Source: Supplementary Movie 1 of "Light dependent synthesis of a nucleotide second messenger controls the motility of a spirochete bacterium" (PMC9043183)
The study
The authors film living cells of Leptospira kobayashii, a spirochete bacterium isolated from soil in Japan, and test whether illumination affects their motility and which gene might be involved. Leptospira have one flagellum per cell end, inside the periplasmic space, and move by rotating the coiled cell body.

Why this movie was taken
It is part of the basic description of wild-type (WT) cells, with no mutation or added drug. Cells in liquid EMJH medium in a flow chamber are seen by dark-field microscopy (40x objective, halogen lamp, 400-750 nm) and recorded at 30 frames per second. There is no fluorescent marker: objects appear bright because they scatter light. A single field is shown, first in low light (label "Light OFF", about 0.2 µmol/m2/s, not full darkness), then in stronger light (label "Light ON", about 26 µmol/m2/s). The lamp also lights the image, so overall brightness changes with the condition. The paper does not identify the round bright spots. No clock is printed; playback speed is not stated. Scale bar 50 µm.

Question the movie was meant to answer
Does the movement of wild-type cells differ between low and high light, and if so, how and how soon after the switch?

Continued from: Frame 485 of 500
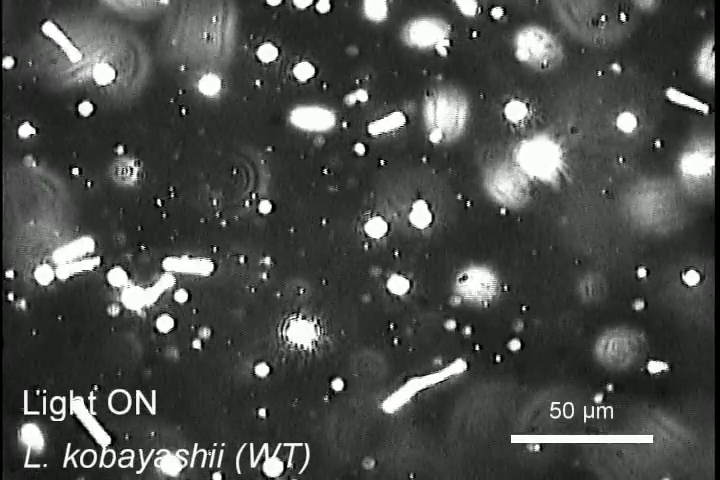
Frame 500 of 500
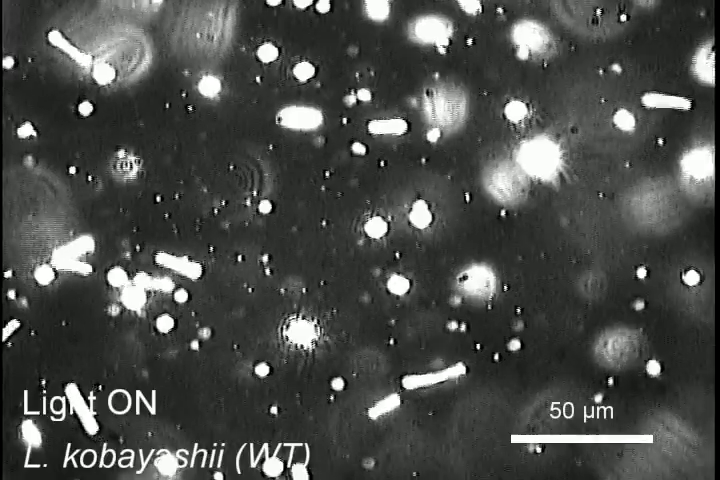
The cells are still fully motile when the movie ends, about 10.6 s after the brightness rose (if playback is real time). The straight runner slides away from the long rod, advancing about 6 µm in 0.5 s (near 12 µm/s) and opening a clear gap. This confirms two cells, neither attached to the other. A rod near the right edge runs about 7 µm along its axis, and a lower-left rod about 5-6 µm. A rod in the left-hand cluster turns clockwise by roughly 50°, and others by about 20°, with little travel. The right-edge runner veers slightly anticlockwise, so the shared turning sense is a tendency, strongest in cells that turn in place.

Overall, low light gave mostly jostling and one slow swimmer. Stronger light raised swimming and turning within about 0.4-0.7 s, without clear adaptation, while that one swimmer stopped at the light step and turned in place instead. Light probably increases motor torque and may also change how the two ends are coordinated, but the sensor, possible warming and reversibility remain untested here.

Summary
Leptospira swim by turning one periplasmic flagellum at each end. Motor torque bends the ends and rolls the coiled body. In other work, a spiral front with a hooked rear gives travel, and matching ends give rotation without travel (PMC8837006).

In low light (frames 1-180, about 6 s if playback is real time), most cells only jostled and pivoted, while one long rod swam slowly at about 6-9 µm/s. The stronger light reached the cells at frame 181, three frames after the label changed. Overexposure hid them until frame 193, about 0.4 s later.

By frame 193 the low-light swimmer had stopped. By frame 203 (about 0.7 s), several other cells were moving along their axes. By frames 239-270 (1.9-3 s), several ran at 15-20 µm/s in different directions, while others curved or turned nearly in place. The former swimmer crept backward and turned clockwise, slowly from the first second and faster by 4-6 s. Swimming and turning continued to the end, about 10.6 s after the switch. Fixed round spots argued against flow. Body roll and end shapes were not resolved after the switch.

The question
Yes: in this field, wild-type cells move more in stronger light. The median speed of tracked rods, measured over half-second steps, was about 2 µm/s in low light and about 5-6 µm/s in the first few seconds of stronger light, with the fastest near 20 µm/s. Overexposure cannot create such runs. The first convincing runs come at 0.4-0.7 s (frames 193-203) and are clear by 1.9 s (frame 239), if playback is real time. The delay is only partly answered, because glare hid frames 182-192 and small displacements just afterwards. Not every cell responded alike, and brighter light revealed cells unseen before. In the companion movie labelled Light ON, mutant cells mostly jostle (median about 1.5 µm/s by a similar measure), so bright imaging alone does not make any cell appear to swim; but that movie has no low-light phase. One field, without a return to low light or a temperature control, cannot establish reversibility or separate light sensing from warming.

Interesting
First, most in-focus turners rotated clockwise (fast turns after frame 240 were several times more often clockwise), while some cells at other depths ran straight or turned the opposite way. This could be a rolling helical body interacting with a nearby wall. The bias is fairly clear, the cause a guess. Comparing cells at the upper and lower glass and mid-chamber would test it: the sense should flip between walls and weaken between them.

Second, the one cell swimming in low light stopped at the light step and then turned in place (frames 180-370), while the right-hand rod's tight curve opened into a straight run at unchanged speed (frames 330-370). Light may supply torque while end coordination decides how it is spent. Confidence is moderate for the change in behaviour and low for light as its cause in a single cell. High-magnification, high-speed imaging of both ends and body roll could show this.

Third, cells differed in how they responded: some ran within 0.7 s, while the former swimmer turned in place and reached its fastest turning only after about 4 s. No clear adaptation appeared within 10.6 s, although the fastest runners left the field and one straight runner slowed slightly, from about 14 to 12 µm/s. This may reflect differing sensor levels or motor states, or chance. Confidence is low. Repeated light steps on tracked cells, imaged at a wavelength shown not to affect motility and with temperature controlled, would distinguish these.

